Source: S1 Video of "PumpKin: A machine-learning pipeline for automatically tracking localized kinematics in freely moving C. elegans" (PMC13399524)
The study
The authors build a software pipeline to measure pharyngeal pumping (feeding) in freely moving, unlabelled C. elegans. One Faster R-CNN object detector looks for the pharyngeal bulb, the part of the pharynx containing the grinder, so that a small region can be cropped around it; later steps follow the grinder within that crop.

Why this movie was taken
It is an example of the first step, bulb detection, in a single day 1 adult on a lawn of OP50 bacteria. Brightfield, stereomicroscope at 6.3x, no fluorescent label. The cyan box is drawn by software and is taken to be the detector's output for the pharyngeal bulb. Single panel. The strain (N2 wild type or eat-2 mutant) and whether the worm was fed or starved beforehand are not stated. Recordings were generally 30 s at 22 frames per second, 3840 x 2160 pixels; this file is smaller and many of its frames are repeats. The plate was sometimes moved by hand to keep a worm in view. No clock or scale bar.

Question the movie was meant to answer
Where does the detector place its box from frame to frame, relative to the worm's body, as the worm behaves freely on the lawn?

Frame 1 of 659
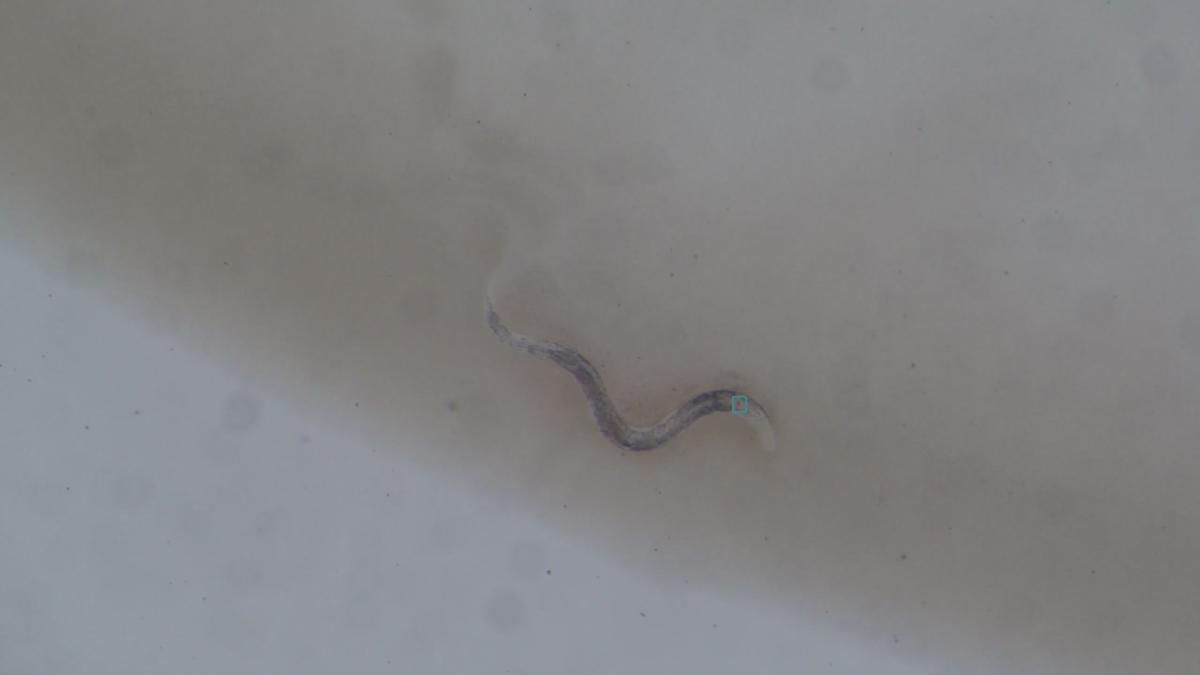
A single day 1 adult worm lies on its bacterial food, its body bent into dorsoventral waves and its blunt, pale head facing away from the thin, tapering tail. The pale head holds the pharynx, a muscular tube that ends in the terminal bulb just before the intestine. In well-fed wild-type worms, pharyngeal muscle contracts about 200–300 times a minute on food (PMC11427329). Each pump draws in bacteria, and the cuticular plates of the grinder inside the terminal bulb crush them before they pass to the gut. In eat-2 mutants, loss of a nicotinic receptor subunit in pharyngeal muscle slows this rhythm (PMC6499512). The intestine, full of light-scattering gut granules, makes most of the trunk dark, so unstained tissue supplies the landmark. The detector's box sits where the clear head meets the dark intestine, which is where the terminal bulb should lie, and a faint dark speck inside it could be the grinder. The worm is inside the lawn, near its border with bare agar, so food surrounds its mouth. The posture fits crawling, but one frame cannot show its direction or whether the worm is pumping. The test is whether the box stays with the bulb as the worm bends and moves.

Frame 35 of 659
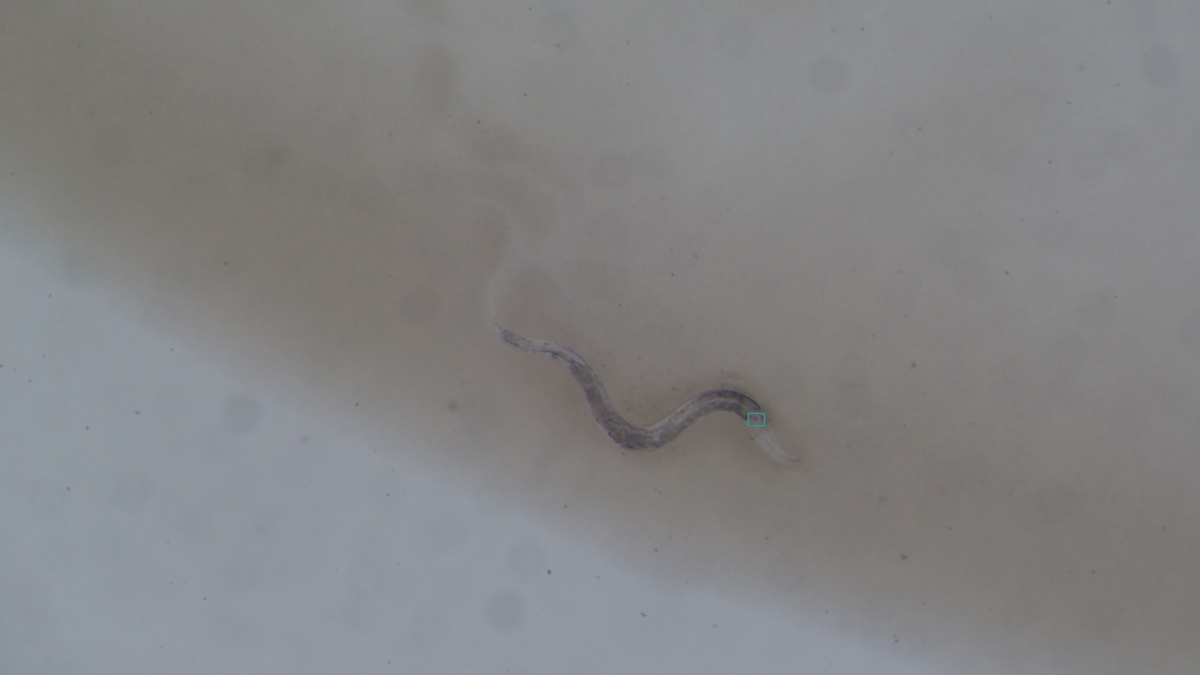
The worm crawls forward, backs up briefly and then advances again, ending only about a twentieth of a body length ahead. The trunk slides through nearly fixed bends: head and tail shift together along the same curved path while the wave crests stay put against the agar. Early on both ends advance, around frames 18 to 24 both slip back, and by frame 35 both have moved forward again, so this is whole-body movement and not just head bending. In other work, forward and backward crawling are driven by separate command interneurons, and short reversals are common on food; that switch probably underlies this one.

The head also swings on its own, its tip curling to the opposite side by the end, as in exploratory head bending. Through all of this the box stays at the junction of pale head and dark intestine, following the presumed bulb backward as well as forward. Pumping is still unresolved.

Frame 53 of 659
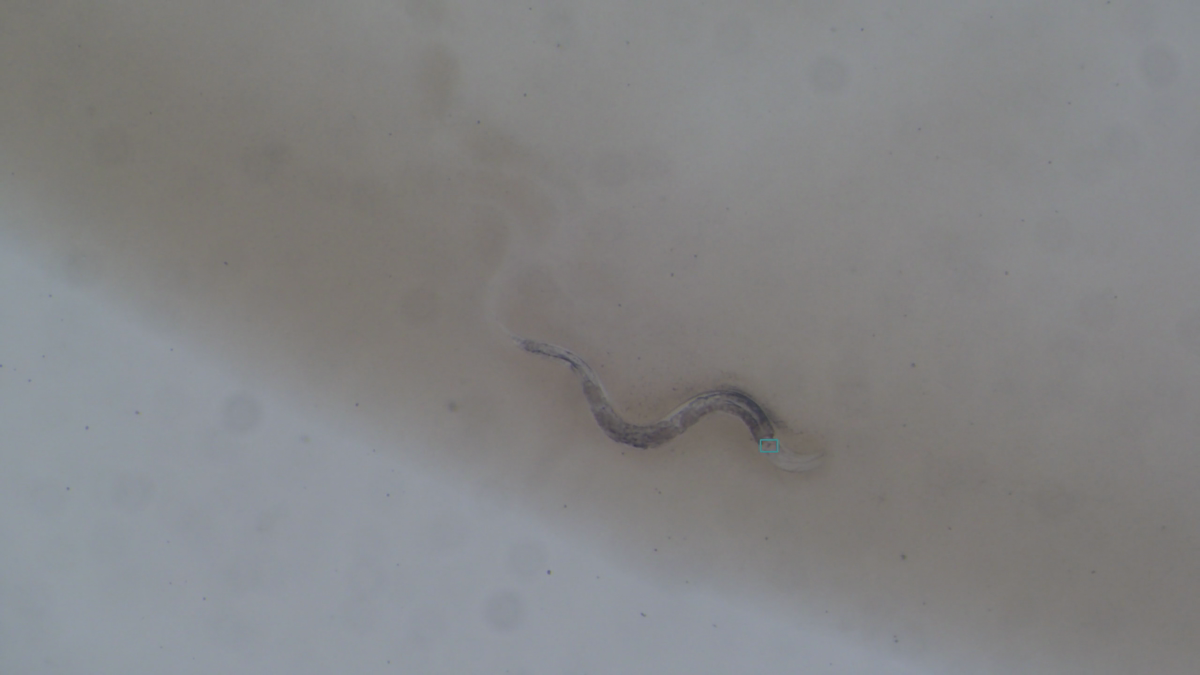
The worm keeps crawling forward with no sign of another reversal, gaining a little more than in the previous interval. Most of the gain comes before frame 44. The trunk then barely moves until about frame 50 and creeps on again by frame 53. The tail enters the path the midbody left, while the main crest and trough stay almost fixed against the agar, so the body wall muscles are turning bending into thrust with little slip. A pale curved line trailing behind the tail is probably the furrow it ploughed through the bacteria.

At the front, the neck follows the head around the crest, and the head now curves back the other way, which looks like the start of the next bend. In other work, stretch-sensitive motor neurons help pass each bend tailward.

The head adjusts its curve even while the trunk nearly pauses, yet the box stays at the head–intestine junction, as expected if it marks the terminal bulb. The grinder's motion remains unresolved.

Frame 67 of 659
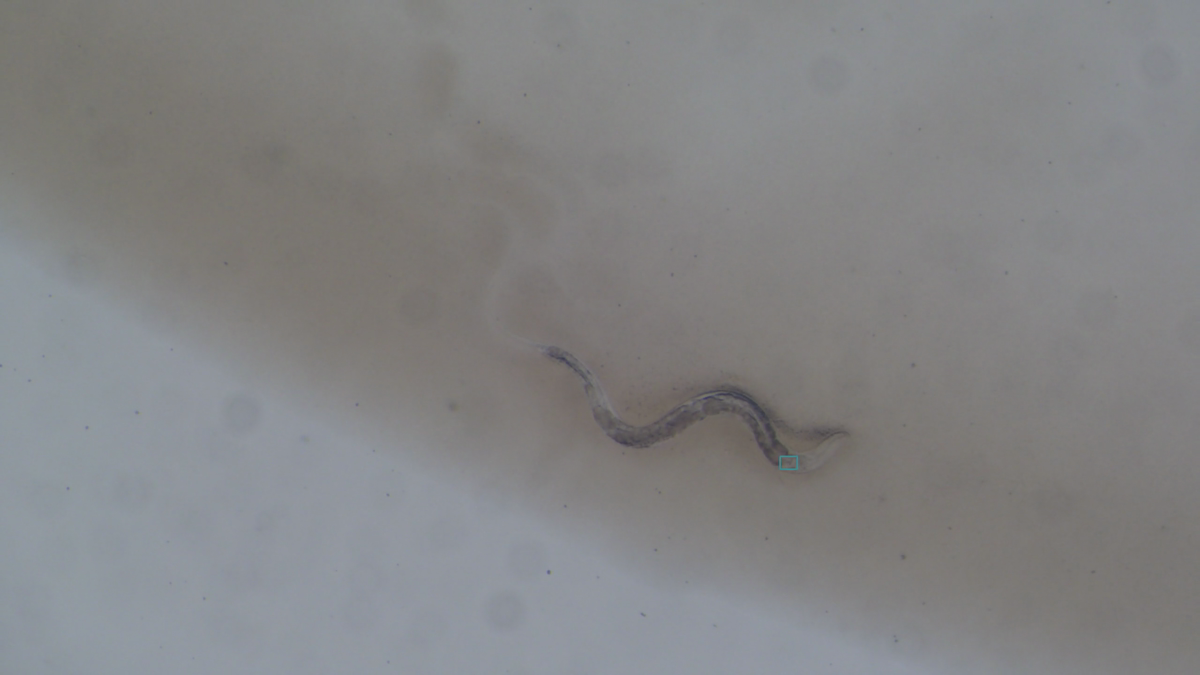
The worm continues forward by about a twentieth of a body length, and its head now makes the next bend of the crawling wave. It creeps until about frame 60, then speeds up as the head swings further toward the side it had begun curving to, so that by frames 65–67 the neck forms a clear new trough. This supports the earlier reading of a bend starting at the head: muscle on the inner side of the curve is probably contracting while the opposite side relaxes. The older crest and trough stay nearly fixed against the lawn while the tail advances about as far as the neck, so thrust still comes with little slip.

The dark streak along the inside of the head's curve is probably bacteria or surface film pushed up by the sweep.

The box descends with the neck into the new bend and stays at the front of the dark intestine, ignoring the swinging nose. Whether the worm is pumping cannot be told.

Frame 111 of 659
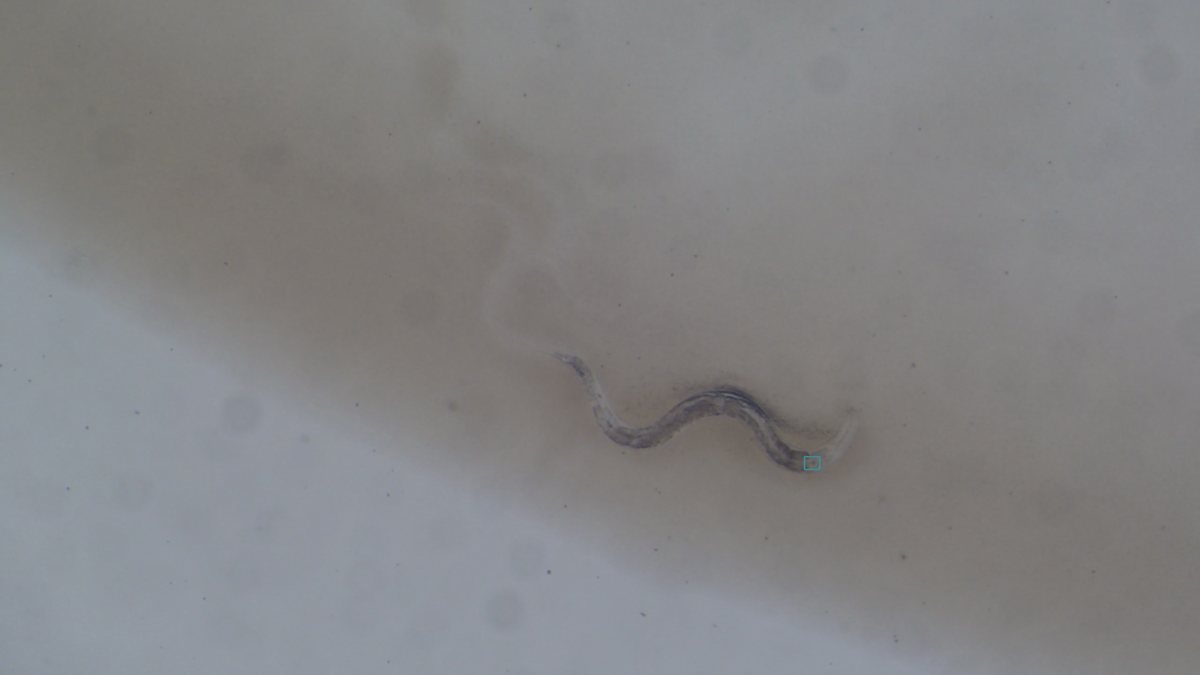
The worm keeps crawling forward, but slowly and with an interruption: it advances to about frame 85, slips back by frame 89, and then creeps on. The net gain is about 6% of a body length over a longer run of frames than before. The slip is about 3% of a body length at the neck and about 2% at the tail, so it is a very short whole-body reversal like the early one, and not just a pull of the head. Stop-and-go crawling fits the slowing on food that, in other work, depends partly on dopamine.

The neck settles deeper into the new bend while the nose flicks on its own. The tip hooks outward near frames 75, 83, 99 and 107 and curls back between them, a flick every half second or so. That is much faster than the trunk wave and fits foraging movements. A dense dark line appears along the inner edge of the head with each hook and fades as the tip curls back, so it follows head posture; only a faint granular band, probably displaced bacteria, stays on the lawn.

The box follows the head–intestine junction through the slip and recovery. A small dark spot sits inside it, and the study's grinder-tracking clip, cut from this same recording, marks that spot as the grinder. A pumping rhythm remains unresolved.

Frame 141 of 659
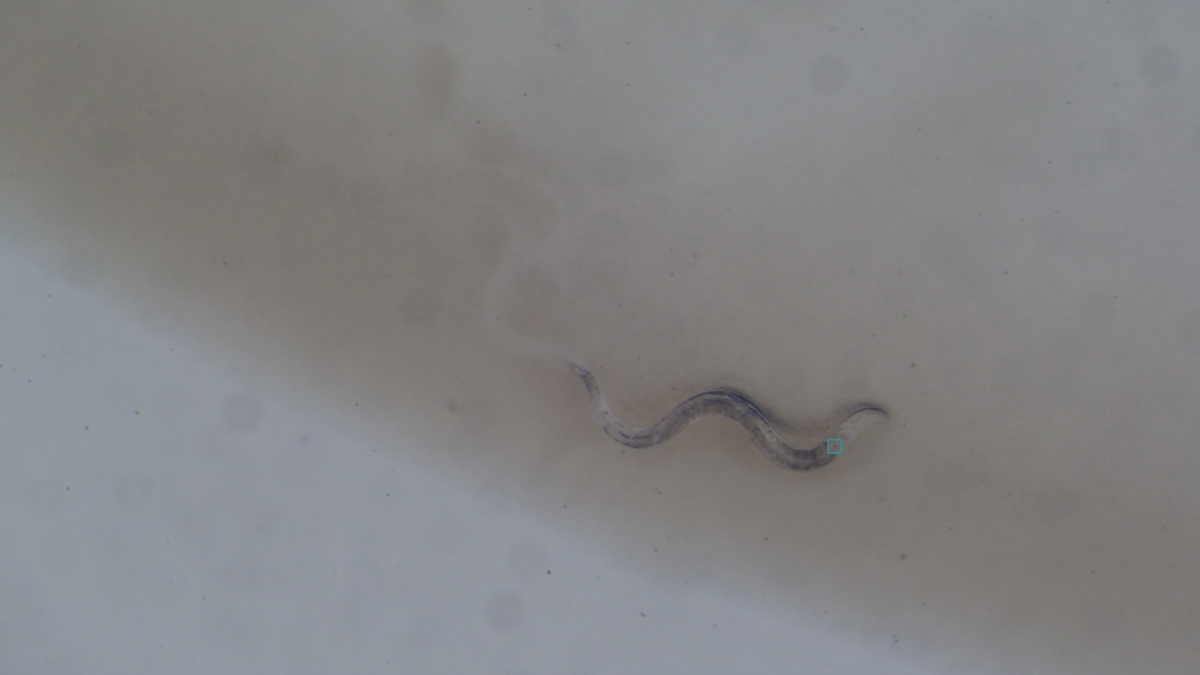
The worm nearly parks its trunk while the head keeps probing the lawn. Most of the small forward gain comes before frame 116. The neck then only creeps, with a little more progress by frame 141, and the tail advances just a few percent of a body length through bends that stay fixed on the lawn.

The head first unfolds from its tight curl. Its tip then flicks to the opposite side, straightens by frame 126, hooks again at 131, relaxes at 136 and hooks most strongly at 141. These flicks are faster than the trunk wave and do not travel tailward, so they look like foraging movements. In other work, neurons including RMD and IL1 drive these through head muscle separately from body crawling. The last, largest hook may be starting the next bend.

The box advances with the neck and stays near the head–intestine junction, ignoring the flicks, as expected for the terminal bulb. Near-pausing on food would suit feeding, but pumping cannot be seen.

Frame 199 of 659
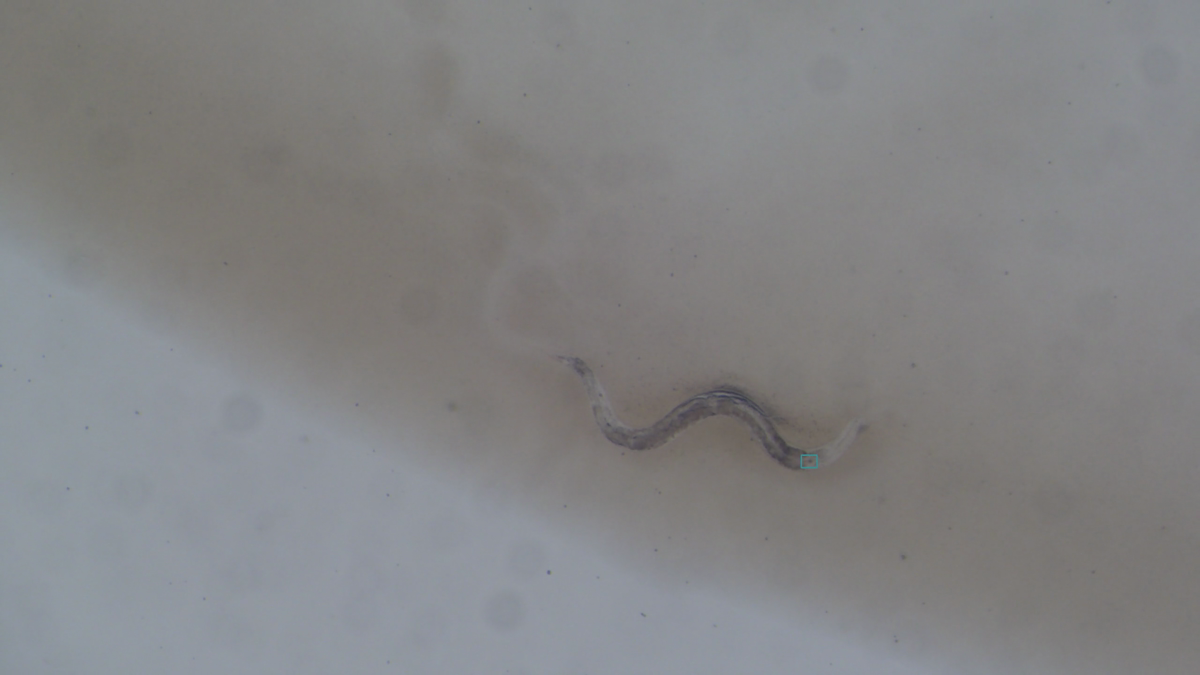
The worm stops advancing and backs up twice, ending behind where it was at frame 141. It creeps forward until about frame 160, with the head extended and its tip bending again. Between about 160 and 168 the neck retreats by about 6% of a body length and the tail by about half as much, so this is already a short whole-body reversal. The tail and trunk then stay almost still to about 193, while the neck eases slightly back and forth. From there to frame 199 neck and tail retreat together again, the tail re-entering its furrow while the trunk bends stay in place. Both steps probably reflect a switch from the forward to the backward command circuit; the trigger cannot be seen.

The hook at frame 141 did not become a new body bend: the head had unfolded by frame 151, so it was more likely a foraging flick. Smaller nose bends continue through the pause.

The box reverses with the head–intestine junction, even as the nose bends again. Its tracking still fits the terminal bulb, but pumping remains unresolved.

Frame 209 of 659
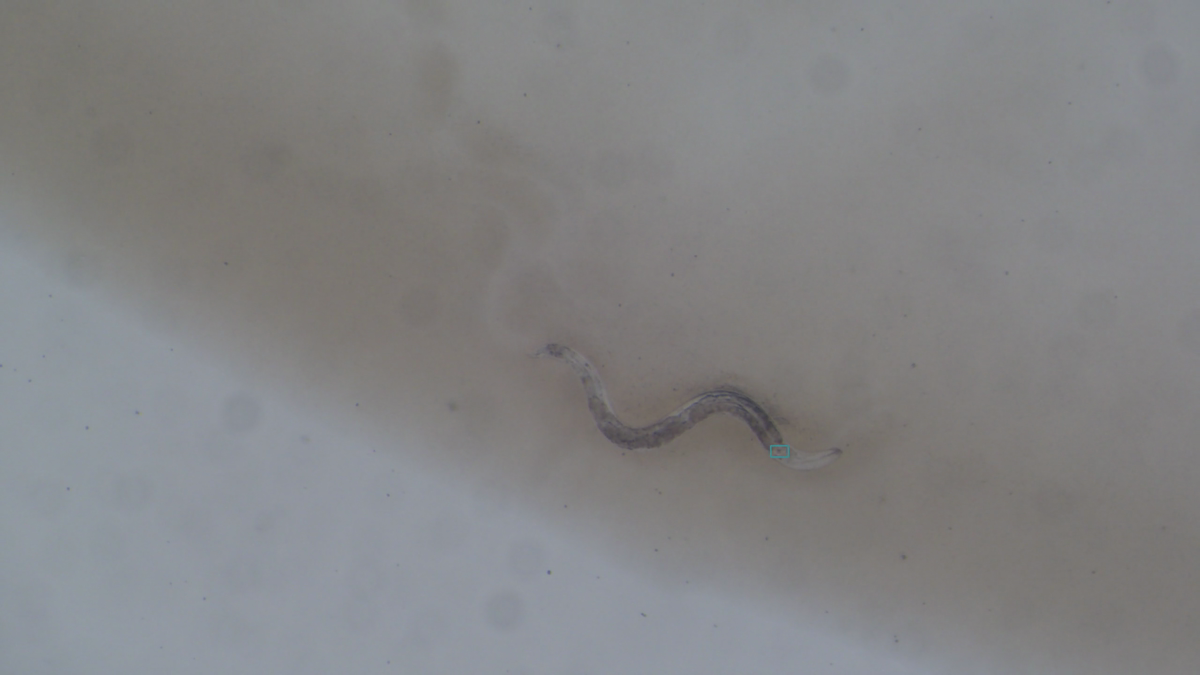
The worm continues its reversal, now as a clear backward run of the whole body and faster than most of its earlier forward creeping. It barely moves to frame 201, then retreats steadily to frame 209. The neck backs up by nearly a tenth of a body length and the tail by about two-thirds as much, while the main trunk bends stay nearly fixed on the lawn. This strengthens the reading of frame 199 as a true reversal. In other work, AVA command neurons drive A-type motor neurons during backing, so that body bends start at the tail and travel headward. That circuit is probably active here, though its trigger remains unseen.

The pale head is drawn back into the trough that the neck occupied, and its nose swings down so that the head follows that curve.

The box retreats with the head–intestine junction, still fitting the terminal bulb, and keeps the small grinder spot inside it. Its outline changes proportions slightly, which says nothing about pumping; a pumping rhythm remains unresolved.

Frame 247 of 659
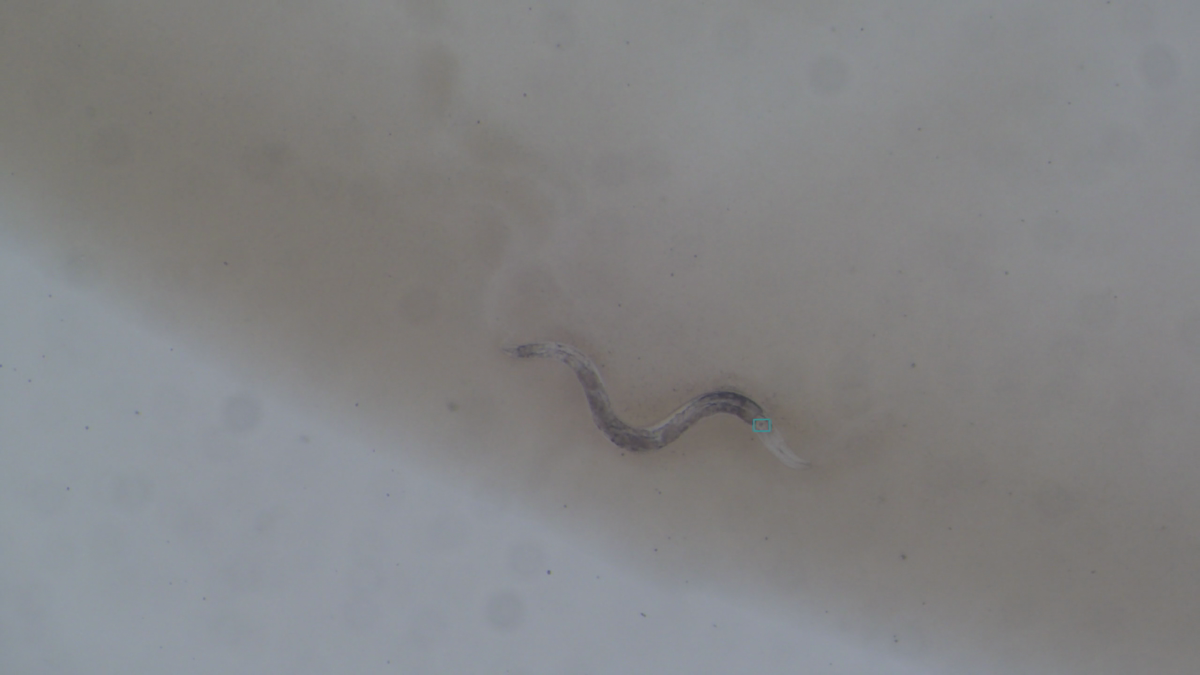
The worm's reversal comes in two bouts separated by a near-standstill. From frame 209 to 234 the trunk holds its posture and the neck at most eases slightly forward, while the head makes only small adjustments. Backing begins again by frame 241 and is faster by frame 247, when neck and tail have each retreated by nearly a tenth of a body length. The similar retreat at both ends shows whole-body movement. The backward circuit was probably re-engaged after a lull, though its trigger cannot be seen.

The tail now arches into a new crest as it backs up. It could be leading a headward-travelling bend, as reversal motor neurons produce in other work, or following its old furrow. Meanwhile the head unfolds from its trough and lies almost straight, so the muscle that held that curve has probably relaxed.

The box retreats with the front of the dark intestine and does not follow the straightening nose, again consistent with the terminal bulb. Pumping remains unresolved.

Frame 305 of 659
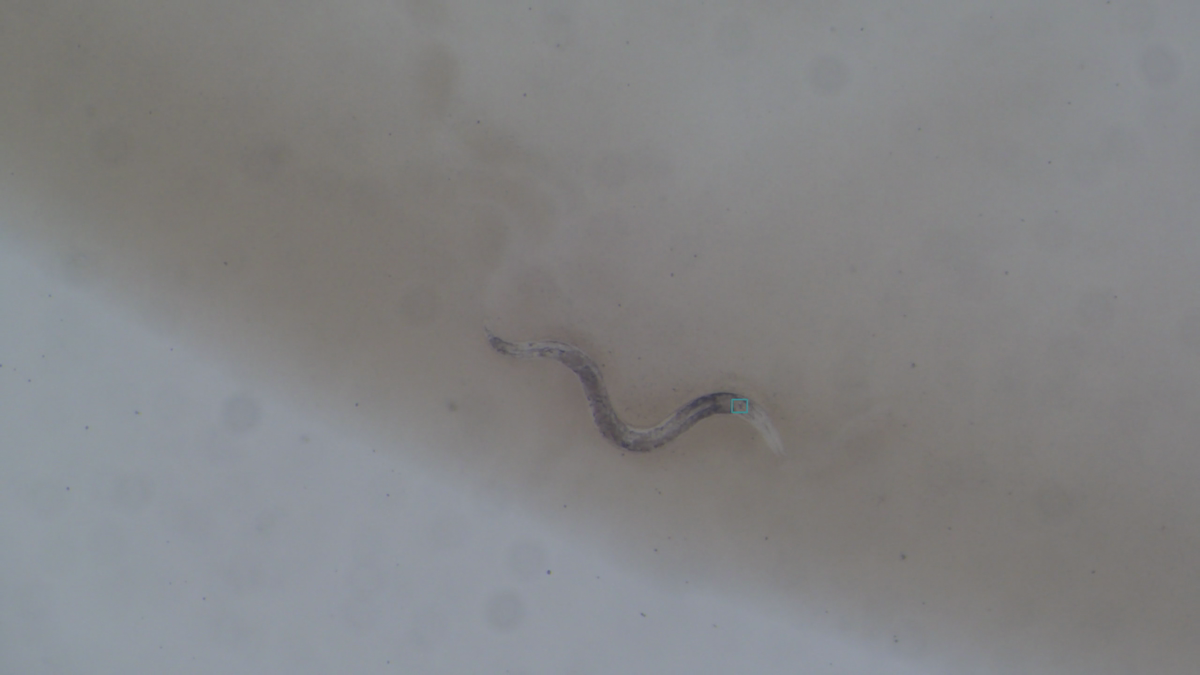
The worm is still backing up, now in small steps separated by pauses. The trunk holds nearly still to frame 266, retreats by frame 276, stays put to about frame 295, and steps back again by frame 305. Over the interval, neck and tail each retreat a little under a tenth of a body length, while the main crest and trough stay fixed on the lawn. The backward drive is probably weak or intermittent, with no return to sustained forward crawling.

The tail tip now turns toward the pale track it left earlier. This favours the body retracing its furrow, although a tail-led reversal wave could follow the same path.

During the pauses the nose bends to one side and straightens again, so head muscle stays active while the trunk rests, as in the earlier foraging movements.

The box retreats only when the neck does, staying at the head–intestine junction, so it still fits the terminal bulb. Pumping cannot be judged.

